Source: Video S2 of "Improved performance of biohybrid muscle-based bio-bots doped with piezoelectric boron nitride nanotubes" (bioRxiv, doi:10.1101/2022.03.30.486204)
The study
The authors cast C2C12 mouse myoblasts in a Matrigel/fibrin hydrogel, with or without piezoelectric BNNTs (5 µg/mL), and place the resulting muscle tissue around a 3D-printed PEGDA skeleton, two legs of unequal length joined by a thin bridge. They test what the nanotubes do to force and motion under electric pulse stimulation.

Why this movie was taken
It is one of four tracking videos (BNNT-loaded or control, 4 or 2 Hz). This one is a BNNT-loaded bio-bot stimulated at 2 Hz with biphasic pulses from platinum electrodes; motion was compared at day 6 of differentiation. Single bright-field view under an upright microscope, no fluorescent marker. Overlays are added by software: the red box is the tracker's region of interest, set on a corner of the skeleton, and the blue dot is its centre. Green text gives tracker type, frame rate (5 per s) and time, 0.20 to 19.80 s. No scale bar.

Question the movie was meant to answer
What, if anything, does the position and orientation of the bio-bot do over time under 2 Hz stimulation?

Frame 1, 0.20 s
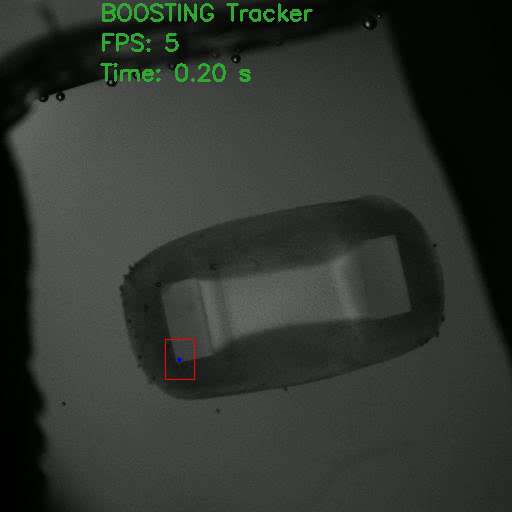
A living muscle ring is stretched around a passive skeleton, forming a simple crawler. The C2C12 myoblasts in the hydrogel are expected to have fused into contractile myotubes, and the dense tissue forms a closed, light-absorbing band around the paler PEGDA frame. Its two long sides run beside the thin bridge and hook around both legs, so shortening should pull the legs together and bend the bridge, whose elasticity re-extends the muscle between beats.

In skeletal muscle, each effective pulse depolarises the membrane, releases calcium from the sarcoplasmic reticulum and drives actomyosin shortening. At 2 Hz, calcium should largely clear between pulses, giving separate twitches rather than tetanus. Unequal legs can then convert symmetric pulling into net travel, because their friction and motion against the floor differ. The piezoelectric nanotubes may have strengthened the muscle during maturation, but this movie alone cannot test that without its control.

At this starting point the ring is intact, fits closely around both legs and has compacted inward beside the bridge, consistent with resting tension built by cell traction. The tracked skeleton corner, on the narrower end, and nearby floor specks provide starting references. One frame cannot show whether the muscle is relaxed or mid-twitch.

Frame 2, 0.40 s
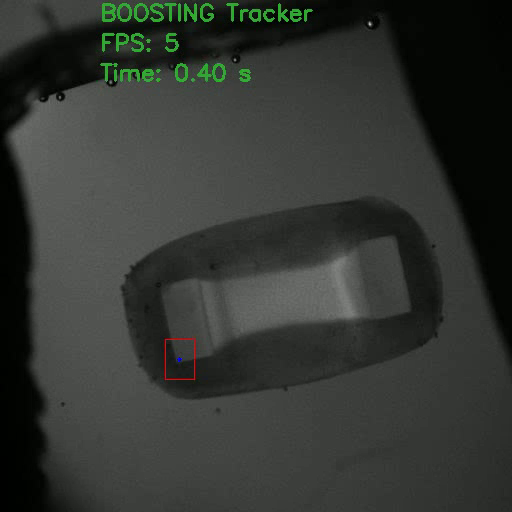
The muscle has probably moved further into a twitch, and the skeleton is flexing under the load. The two rounded ends of the ring, with the debris stuck to them, have moved slightly toward each other while the tracked skeleton corner stays put. Opposite movements at the two ends indicate shortening along the ring rather than drift of the whole bio-bot. The sloping junctions between bridge and legs also change shading in opposite ways, sharper and brighter at the wider end, duller and broader at the other. This suggests that the legs are tilting as the bridge bends, though brightness alone does not give the angles.

This 0.2 s step is less than half of the 0.5 s pulse period, so two frames can catch different phases of one beat. There is no clear net travel or turning yet. One nearby speck has also shifted slightly, so the specks may be loose and are weaker references than I suggested.

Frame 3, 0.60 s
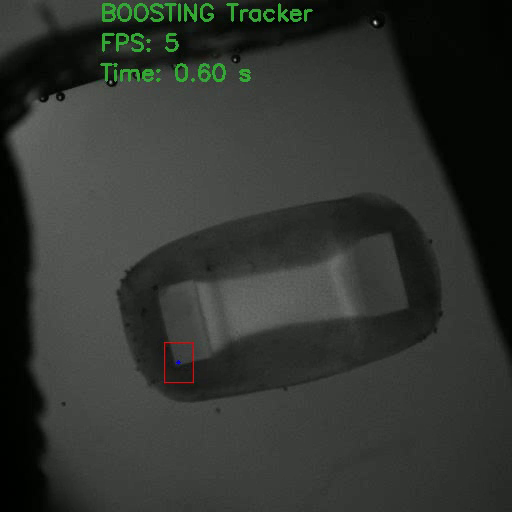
The muscle is probably relaxing from the twitch, and the recoiling skeleton has carried the whole bio-bot along the floor. The leg-bridge junctions reverse their earlier shading change, duller at the wider end and brighter at the narrower, as expected if the legs tilt back. The debris-marked ends of the ring also sit very slightly farther apart.

The larger change is nearly rigid: both legs shift toward the narrower end while the body swings roughly 1-2° anticlockwise, with little change in the distance between them. The floor specks barely move, so the bio-bot itself has slid and turned. The tracked corner moves too, though its marker seems to lag slightly, understating the step.

A grip that differs between the legs could turn recoil into a slide. The turn needs a left-right imbalance as well, probably unequal pull from the two muscle sides, one of which looks thicker, or uneven floor contact. Later beats must show whether this step persists or reverses.

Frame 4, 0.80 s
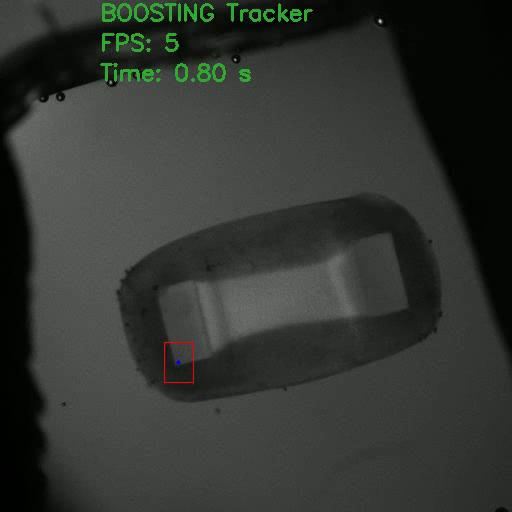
The bio-bot has kept the step and turn it made by 0.60 s: both legs, the tracked corner and the debris-marked ends of the ring stay where they were, and its orientation is unchanged. The earlier slide therefore did not spring straight back, as expected if friction under the legs exceeds whatever elastic force is left in the muscle and bridge.

The muscle is probably at rest between twitches, with calcium largely pumped back into the sarcoplasmic reticulum. The ring keeps its full relaxed length, and the leg-bridge junctions change shading only faintly, so any residual flexing is very small. This quiet interval fits 2 Hz pacing: the ring was shortened at 0.40 s, so the next pulse is not due until about 0.9 s, and a missed twitch between these two frames is unlikely.

A gas bubble at the chamber edge shifts and another enters at the far corner, hinting at fluid movement or electrode gas. The bio-bot does not follow them, so flow is not visibly carrying it over this interval.

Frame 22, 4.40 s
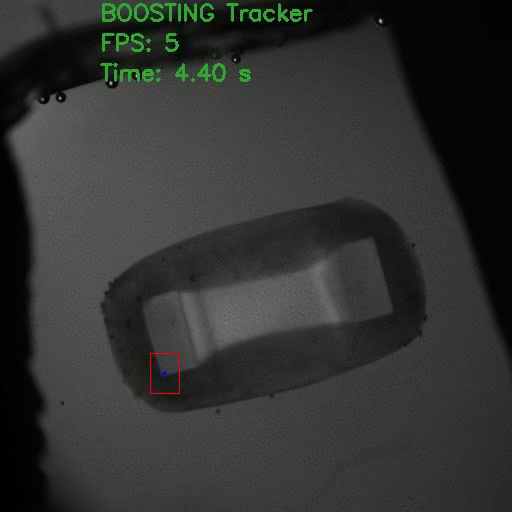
The muscle is now twitching at the pacing rhythm and the bio-bot crawls, with the narrower leg leading: over about seven stimulus periods both legs and the whole ring advance roughly 5% of the ring's length, mostly along the long axis. The ring shortens by about 1% at each beat, with the wider-end junction brightening as the bridge flexes, and returns to the same resting length, so there is no lasting shortening or slippage off the skeleton. The two nearby floor specks barely move, which argues against camera shift or strong bulk flow.

The ratchet is leaky. When the ring is caught shortened, at 1.4 and 3.0 s, the leading leg has slipped back by a quarter to a half of a beat's gain; as the ring re-lengthens both legs move forward by more than was lost. Recoil of the bridge and muscle, with unequal grip or drag under the legs, would give this net advance.

The body turns about another 1.5° anticlockwise, the leading leg swinging sideways much more than the trailing one, but not smoothly: it swings back about 0.4° between 1.2 and 1.6 s before turning on. A left-right imbalance in pull or floor contact remains likely, with grip varying from beat to beat.

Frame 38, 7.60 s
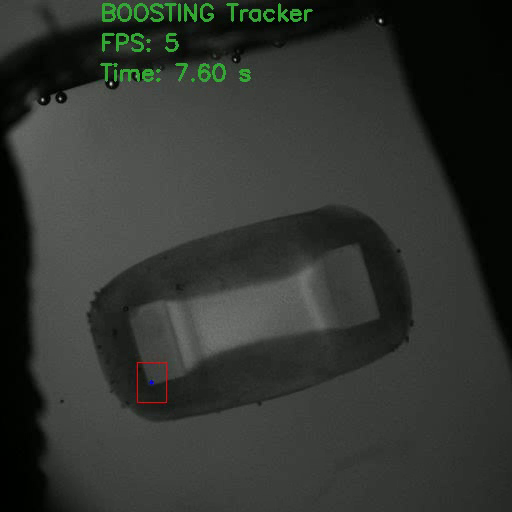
The bio-bot keeps crawling at about its earlier pace, so the muscle shows no obvious fatigue over roughly six more stimulus periods. Both legs and the ring advance together by about 5% of the ring's length, narrower leg first, or a little under 1% per period on average. Near 7.4 s the tracked corner and the adjacent tissue speck hold, step forward and then nearly hold again, which supports the ratchet: friction probably keeps most of each twitch's gain.

The body turns a little under 1° more anticlockwise, and its path now runs some 10-15° off its long axis, toward the side it is turning to. Persistent unequal pull or uneven leg grip would explain both, but neither can be singled out here.

A floor speck that lay just outside the ring stays put while the ring edge reaches it, so this is real travel over the floor. Leg spacing and ring length are unchanged: the gain comes from repeated beats, without lasting muscle shortening.

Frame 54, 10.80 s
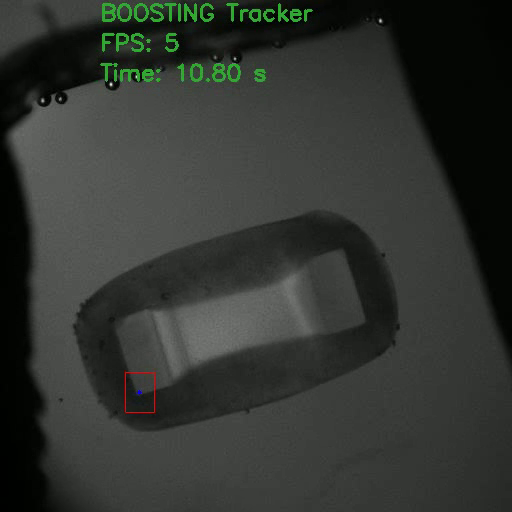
The muscle is still driving steady crawling, with no obvious fatigue about 10 s in: over some six more stimulus periods both legs and the ring advance another 5% or so of the ring's length, narrower leg first. Each shortening of the ring is still about 1%, as in the first seconds; leg spacing and resting ring length are unchanged, and the nearby floor speck does not travel with the bio-bot.

The body turns roughly 1.3° more anticlockwise, the leading leg again moving sideways further than the trailing one. About 0.5° of this comes in a single beat near 10.0 s, so the heading curves in uneven steps, though the net turn keeps one direction. A left-right bias in pull or grip, acting more strongly on some beats, would explain this.

The latest beat places the step within the twitch. At 10.4 s the ring's ends are drawn inward and the wider-end junction sharpens, while the leading leg slips back slightly and the trailing leg holds. By 10.6 s the ring has re-lengthened and both legs have moved forward together, then stay there. As at 0.4-0.6 s, the gain comes during relaxation, probably from elastic recoil with more resistance to sliding back than forward.

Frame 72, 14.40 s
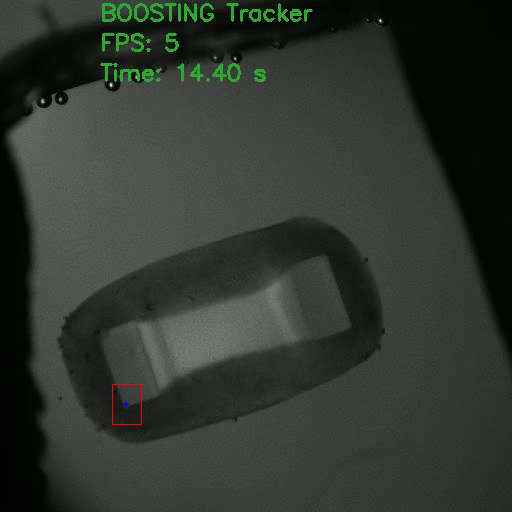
The muscle still drives the crawl about 14 s in, so excitation, calcium cycling and shortening are probably keeping up with the pulses. Over about seven more stimulus periods both legs and the ring advance roughly 5% of the ring's length, narrower leg first. That is again about 0.7-0.8% per period, with no clear slowing. Leg spacing and resting ring length are unchanged, so the muscle has neither slipped off the legs nor developed lasting contracture.

The body turns another 1.5-2° anticlockwise, almost entirely because the leading leg swings sideways while the trailing one keeps nearly to the body's line. Nearly half of this turn comes in one beat, about 0.8° between 11.4 and 11.6 s as the ring relaxes. So although the direction of turning is constant, its size is not: a built-in asymmetry of the muscle sides or legs could set the direction, while changing floor contact sets how far each beat turns the body. The floor speck moves far less than the ring that is closing on it.

Several beats show the cycle clearly. At 11.4 and 13.0 s the ring is short and the leading leg has slipped back a little; 0.2 s later the ring is long again and both legs have jumped forward. The last beat before 14.4 s is caught only partly, as two smaller forward steps.

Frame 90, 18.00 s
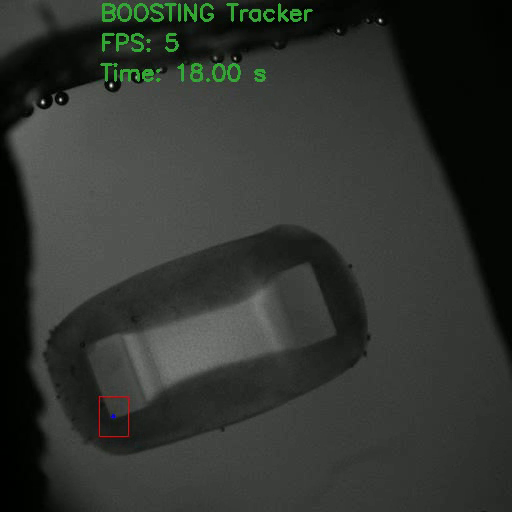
The muscle is still driving the crawl at an undiminished pace 18 s into the movie. Over some seven more stimulus periods both legs and the ring advance another 5% or so of the ring's length, narrower leg first. The ring still shortens by about 1% at each beat and the leg spacing again matches the earlier value, so each twitch is followed by re-extension, with no sign of contracture building up. Excitation, calcium release and reuptake therefore probably still complete a cycle for each effective pulse, at least over this short run.

The body turns about 1.3° more anticlockwise, within the earlier range and without one dominant step, and its path stays about 14° off its long axis. A persistent bias in pull or leg contact remains the simplest reading. The leading tissue edge has now reached a floor speck that moved only a small fraction as far, confirming travel over the floor.

In the last beat the ring is partly shortened and the tracked corner nearly holds at 17.8 s; by 18.0 s the ring is long again, the wide-end junction has softened and both legs have stepped forward. The gain again falls in relaxation.

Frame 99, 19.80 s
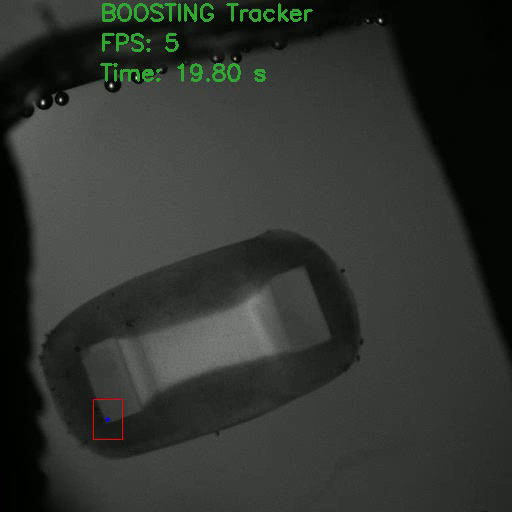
The muscle is still propelling the bio-bot at nearly its usual rate: over about 3.6 stimulus periods both legs and the ring advance roughly 2% of the ring's length, narrower leg first. Leg spacing is preserved, so twitch and re-extension still balance, with no clear fatigue. The body hardly turns, although its path still runs well off its long axis. At the earlier rate only about half a degree was expected, so this may be normal variation rather than loss of the bias. The leading tissue is now close to the chamber edge, but a narrow gap remains visible.

The last beats again put the gain in relaxation. Between 18.8 and 19.0 s the shortened ring re-lengthens and both legs step forward. They then advance in two smaller steps from 19.2 to 19.6 s, the first while the ring is still partly shortened. By 19.8 s debris on the ring's wide end is drawn inward and the adjacent junction sharpens, a new twitch loading the bridge, and the legs stop advancing.

Adding up the intervals, repeated twitches have carried the bio-bot a little over a quarter of its length and turned it about 8.5° anticlockwise.

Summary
A ring of skeletal muscle crawls by shortening against a flexible skeleton, whose bridge probably re-extends it after each twitch. The ring shortens by about 1%, roughly 1.9 times per second of movie clock, close to one twitch per 2 Hz pulse. Each effective pulse should trigger calcium release, shortening and reuptake, though the frames show only the mechanical result. Shortening at 0.40 s is followed by a slide and a 1.5° turn at 0.60 s, which is kept at 0.80 s. The muscle then drives a steady crawl, narrower leg first, at about 0.7% of ring length per beat. As the ring shortens, the leading leg often slips back slightly while the trailing leg holds or creeps forward; as it re-lengthens both legs jump forward, then rest until the next beat. Unequal grip or drag under the legs probably rectifies the beats. By 19.80 s the body has travelled a little over a quarter of its length and turned about 8.5°. Twitch size, leg spacing and speed are unchanged, so there is neither visible fatigue nor contracture; cultured C2C12 myotubes can contract steadily for hours at 1 Hz (PMC3534077), so this run is short.

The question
The bio-bot moves persistently forward, narrower leg first, while turning anticlockwise in uneven steps, so its path runs about 13° off its long axis. The movie answers this clearly for this one bio-bot. The chamber edges stay fixed and floor specks move far less than the bio-bot, which excludes camera drift. The beat cycle emerges when many beats are compared, because the frames sample different phases; a single beat has only about 2.6 frames. Pulses are not marked and no unstimulated stretch is shown. The companion control at 2 Hz also crawls, about a fifth of its length in a similar time, and turns about 5° the other way. Crawling therefore does not need the nanotubes. This bio-bot went further, but one of each cannot establish a nanotube effect.

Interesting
1. The first step turns the body about 1.5°, the largest of several sporadic turns: about 0.8° near 11.6 s, about 0.5° near 10.0 s, and a brief 0.4° reversal at 1.2-1.6 s. The ring did not visibly shorten more in the first twitch than in later ones, so changing leg contact fits better than a stronger rested twitch. The steps are clear; their cause is a guess. Test: image leg contact from below at high speed with a force readout.

2. Net turning keeps one direction but slows over roughly the last third while forward speed does not. Unequal pull from the two muscle sides or uneven leg contact could set the direction. Contact with the chamber edge is unlikely to explain the whole easing, since a gap remains visible near the end. Test: flip the ring on the skeleton, then image sarcomeric myosin and myotube alignment on each side.

3. Bubbles at the chamber edge grow and multiply during stimulation. Biphasic pulses through platinum can cause partial electrolysis and raise peroxide in medium (PMC10668359), which might eventually weaken excitation or calcium handling, although twitch size does not fall here. Bubble growth is visible; the source is a guess. Test: measure pH and peroxide, run pulses without tissue, and follow twitch force for longer.

